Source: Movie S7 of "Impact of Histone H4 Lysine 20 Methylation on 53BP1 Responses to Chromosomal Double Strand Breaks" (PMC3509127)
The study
The authors use a focused near-infrared multi-photon laser (780 nm) to make DNA breaks in a tiny volume of the nucleus of living mouse embryonic fibroblasts. They film fluorescent DNA damage response proteins and test what histone methyltransferases do in the response.

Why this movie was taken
It is the example for fibroblasts homozygous mutant for WHSC1, a histone methyltransferase; wild-type cells were the comparison in the study. The cells express mCherry-F53BP1, the minimal localization fragment of the repair protein 53BP1 fused to mCherry, shown here in greyscale (brighter means more reporter). Single panel, epifluorescence. Two images were taken before a five-second laser exposure, then the cell was followed; the stated frame interval is 10 or 30 s. The printed clock (min:sec) runs from -00:40 to 20:30, with negative times presumably before the laser. The white box in the first frame probably marks the targeted site, but the paper does not say so. Scale bar 10 µm.

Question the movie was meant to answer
In cells with mutant WHSC1, does the distribution of the 53BP1 reporter change after laser damage, and if so where and how fast?

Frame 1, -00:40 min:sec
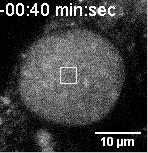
The large, rounded compartment, just over 20 µm across, is the nucleus of a living mouse fibroblast, filled with mCherry-F53BP1. This fragment keeps what 53BP1 needs to find broken DNA: an oligomerization region and tandem Tudor domains that bind histone H4 dimethylated on lysine 20, plus, from other work, a neighbouring motif that reads ubiquitinated H2A. Because H4K20me2 is abundant throughout chromatin, methylation alone does not mark a break. In other studies, ATM phosphorylates H2AX around a break, MDC1 docks there, and RNF8 and RNF168 ubiquitinate the local chromatin, which lets 53BP1 accumulate over minutes and favour end joining. WHSC1 has been proposed to add H4K20 methylation at breaks, so this mutant cell tests whether recruitment needs it.

The nucleus is now in its state before the laser. The reporter is spread through the nucleoplasm and much dimmer outside, as expected for a nuclear protein that is mobile or only weakly bound. The boxed region, probably the target, holds no more reporter than its surroundings. A few faint brighter patches, one beside the box, could be weak foci at spontaneous damage or uneven chromatin; they barely rise above the noise. Any later concentration should therefore reflect redistribution from this nearly even pool.

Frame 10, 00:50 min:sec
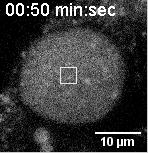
The laser has just destroyed fluorescence in part of the reporter pool, and the nucleus has already refilled the target, but it has not clearly begun to concentrate there. At 00:00 the signal inside the box falls abruptly by about 30%, and the rest of the nucleus falls by roughly 8-20%, most near the target. The cytoplasmic signal does not drop, so the pulse, probably by bleaching mCherry, explains this better than a lamp or focus change. The dip places the pulse just before 00:00 and the target in the box. Its centre recovers to the level of its surroundings by about 00:30-00:50, so fresh reporter moves in within tens of seconds: most of it is mobile or only briefly bound.

Supply therefore seems not to limit recruitment, although the dip could hide very early binding. At 00:50 the box holds at most a hint of excess. A lag fits a reader that waits for chromatin to be prepared. In other cells, ATM signalling and H2AX phosphorylation begin within seconds to a minute, and RNF8/RNF168 ubiquitination builds more slowly. Those steps are probably under way here, unseen by this reporter.

The faint patches beside the box and near the nuclear edge keep their places before and after the pulse, so they are real structures, perhaps weak foci or denser chromatin.

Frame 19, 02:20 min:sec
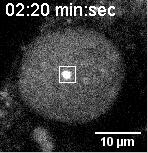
The damaged chromatin is now capturing the 53BP1 reporter, so this WHSC1-mutant cell can still recruit it. Inside the box, the fragment first rises above the range of the nucleoplasm around 01:10, forms a clear focus by 01:30, and by 02:20 is a dense spot about 2 µm across. The centre reaches display saturation from about 02:00, which may hide further loading. The focus forms exactly where the laser had bleached the reporter.

A lag of about a minute followed by a steep rise suggests that binding sites had to be made first, probably H2A ubiquitination by RNF168 beside H4K20me2 already present; oligomerization would strengthen the hold. In HeLa cells hit by carbon ions, 53BP1 likewise waited about 77 s (PMC3408406). New synthesis is too slow to explain this rise, so the fragment must come from the nuclear pool. That pool dims only by about 5% over this interval, from depletion, bleaching or both.

The older patch beside the box stays faint. WHSC1 could still affect the rate or amount, which needs the wild-type comparison.

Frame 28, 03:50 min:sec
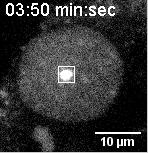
The damaged chromatin is still loading the 53BP1 reporter, so recruitment in this WHSC1-mutant cell continues well past the first steep rise. The focus enlarges in small, steady steps, from about 2 µm across to roughly 2.5-3 µm, without a pause or a loss phase.

Two processes could widen it. The histone marks may be spreading outward from the breaks: in other cells, MDC1 holds ATM near phosphorylated H2AX and RNF168 binds the ubiquitin mark it makes, so both can extend along neighbouring chromatin. Or the fragment may simply be packing more densely into the same chromatin, because a brighter, saturated spot also looks wider. The frames cannot separate these, nor show whether loading is slowing.

Either way, the response stays local: no new focus appears elsewhere, and the older patch remains faint. The nucleoplasm dims slightly further, consistent with a pool feeding the focus, though bleaching would look the same.

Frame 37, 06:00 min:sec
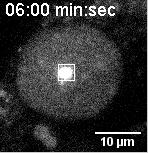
The damaged chromatin still holds and probably still gains 53BP1 reporter, but the visible growth is now slow: the focus widens only from about 2.9 to 3.2 µm in two minutes. That could mean that nearby binding sites are filling or that the histone marks spread more slowly, although the saturated centre hides any change in density.

The reporter is also gathering just outside the main focus. A faint spot beside it, hinted at from about 04:00, recurs in the same place and is clearer by 06:00, well above the glow on the other sides of the focus. It may be a neighbouring chromatin domain gaining the ubiquitin mark, or a few breaks at the fringe of the laser volume; its weakness fits fewer binding sites.

The older patch on the opposite side is hard to see in any single frame but is still present when successive frames are combined, with somewhat less contrast. Glow from the growing focus could lower that contrast, so the patch gives no good evidence that the focus is stripping reporter from it. The focus moves slightly with the whole nucleus, so this is not chromatin migrating within it.

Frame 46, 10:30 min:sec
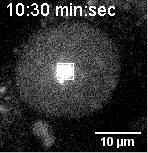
The damaged chromatin is still accumulating the 53BP1 reporter ten minutes after damage, so binding sites in this WHSC1-mutant cell are not yet full. The main focus widens gradually from just over 3 µm to about 3.5-4 µm. That is slower than in the first minutes, but I see slow loading rather than a plateau.

The satellite spot gives the better evidence, because it began well below saturation. It brightens in place, reaches saturation in its brightest points from about 07:30, and has joined the main focus by about 09:00-10:00. Stray light from the focus adds to it, but comparable positions on other sides of the focus stay far dimmer, so that chromatin is probably gaining reporter itself, perhaps as RNF168-dependent ubiquitination builds there. A soft halo also grows around the focus; in epifluorescence, out-of-focus light could produce it without any spread of histone marks.

The nucleoplasm dims by less than a tenth over this interval, so unbound or weakly bound reporter probably remains available. There is no sign of release, so this reporter shows retention but not whether the breaks are being repaired.

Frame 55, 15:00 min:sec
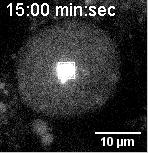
The damaged chromatin keeps its 53BP1 reporter fifteen minutes after damage and is probably still adding a little. The main focus widens only marginally, to roughly 4 µm, so most of the visible expansion came earlier. The satellite, already fused with the main focus, is close to saturation throughout and brightens only a little more. Saturation now hides loading in both, so a plateau would be hard to recognise.

The nucleus turns by roughly ten degrees as it drifts, mostly between about 10:00 and 14:00. The laser focus, its satellite and the older faint patches turn together, as expected for sites fixed to chromatin. A weak spot near the nuclear edge, faintly present in averaged frames from the start, stands out from about 11:00. Because this coincides with the turn, a tilt that brings it into focus is the likeliest cause, though a modest gain of reporter there cannot be excluded. It stays far dimmer than the laser site.

The faint older patch beside the target is still there. These sites stay weak while the laser site holds far more reporter, as expected if dense breaks create many binding sites locally. The nucleoplasm dims only slightly, and nothing shows release.

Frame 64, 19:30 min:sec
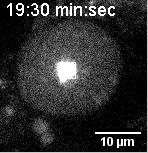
The damaged chromatin is still holding its 53BP1 reporter nearly twenty minutes after damage, with little or no visible growth. The focus widens from roughly 4 to at most about 4.5 µm by 16:30, then hardly changes, and the former satellite remains a blunt extension of it. Either the nearby binding sites are close to full or any further loading is hidden by the saturated centre. Bound 53BP1 exchanges with the free pool in other cells, half of it within about 20 s in compact foci (PMC12461648), so this persistence probably reflects lasting binding sites rather than immobile protein. It does not show whether the breaks are repaired.

The weak spot near the nuclear edge stays distinct through 16:00-18:00, then softens a little. Movement through focus explains this better than a new damage response.

Outside the nucleus, one bright granule shifts by over a micrometre while the damage focus keeps its place. It is probably a vesicle, perhaps a lysosome holding acid-resistant mCherry, and its movement suggests the cytoplasm remains active.

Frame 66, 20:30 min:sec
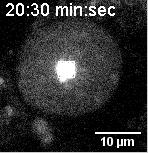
The damaged chromatin holds its 53BP1 reporter through this last minute with no measurable gain or loss: the focus stays near 4.5 µm, and the former satellite remains a blunt extension of it. One minute is too short, and the centre too saturated, to call this a plateau. A faint patch just beyond the extension is no stronger than the flicker, so it is not evidence of further spread.

Overall, this WHSC1-mutant cell strongly gathers the reporter only around the laser site, within about two minutes, then loads it more slowly and retains it to the end. Normal WHSC1 function is therefore not essential for recruitment here, probably because H4K20me2 already present suffices. In other mouse fibroblasts, depleting WHSC1 (MMSET) left global H4K20me2 and 53BP1 recruitment to uncapped telomeres intact (PMC7299843). Smaller effects on speed or amount need unsaturated measurements in many mutant and wild-type cells, and the reporter cannot show whether repair is complete.

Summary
53BP1 waits in the nuclear pool until broken chromatin offers it binding sites. In other cells, ATM, MDC1, RNF8 and RNF168 create these by ubiquitinating H2A near H4K20me2, which is already abundant. Before the laser, the mCherry-F53BP1 reporter fills this WHSC1-mutant nucleus almost evenly. At 00:00 the pulse bleaches about 30% of the signal in the box and less elsewhere in the nucleus; mobile reporter refills the target by about 00:30-00:50. Reporter rises above its surroundings around 01:10, forms a clear focus by 01:30 and a dense spot about 2 µm across by 02:20. This lag and steep rise suggest that upstream marking must come first, though no marks are imaged. The focus then widens more slowly, to just over 3 µm at 06:00 and roughly 4-4.5 µm from 15:00 on. A neighbouring spot appears from about 04:00-06:00, joins it by 09:00-10:00 and then approaches saturation. The nucleus turns by roughly ten degrees around 10:00-14:00, carrying the focus and fainter sites with it. The nucleoplasm dims, and no release is seen. Saturation hides later loading and exaggerates width.

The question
Yes: in this WHSC1-mutant cell the reporter redistributes, strongly only at the boxed site and its immediate edge. The movie answers where and roughly how fast clearly: the local bleach at 00:00 fixes the target and time, accumulation starts at about 01:10, and 06:00 to 20:30 show slower widening and retention. Functional WHSC1 is therefore not essential for recruiting this fragment here. The start is similar in the study's companion movies: between about 01:00 and 01:30 in one control wild-type cell, about 01:30 in another, and about 01:00 in a wild-type cell with WHSC1 knocked down. Whether WHSC1 matters is answered only partly: single cells with saturated displays and different frame intervals cannot exclude changes in rate or amount, and full-length 53BP1 might behave differently.

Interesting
1. The satellite spot gains reporter minutes after the main focus, and later turns with the nucleus. It could be a separate chromatin domain marked by spreading ubiquitination, or sparse breaks at the laser's fringe. I am confident it is real, unsure of its cause. Unsaturated confocal imaging with γH2AX and a break-end marker, with and without RNF168, could separate these.

2. The nucleoplasm loses about 10-15% with the laser pulse and roughly a further 30% of what remains by the end. Bleaching can explain this: a companion cell that forms no focus loses about a quarter after the pulse, while one control cell that forms a focus loses only a few percent. Depletion of the free pool is therefore not shown, though it could contribute. Unsaturated total nuclear intensity, undamaged controls and varied expression levels would test it.

3. Faint patches present before the laser, including one beside the target, never strengthen like the laser site. One near the nuclear edge stands out from about 11:00 as the nucleus turns, probably by coming into focus. They may be old, weak damage foci or denser chromatin, suggesting that proximity alone does not bring strong recruitment. I am moderately confident they are real, unsure what they are. Co-imaging DNA and γH2AX in three dimensions would identify them.

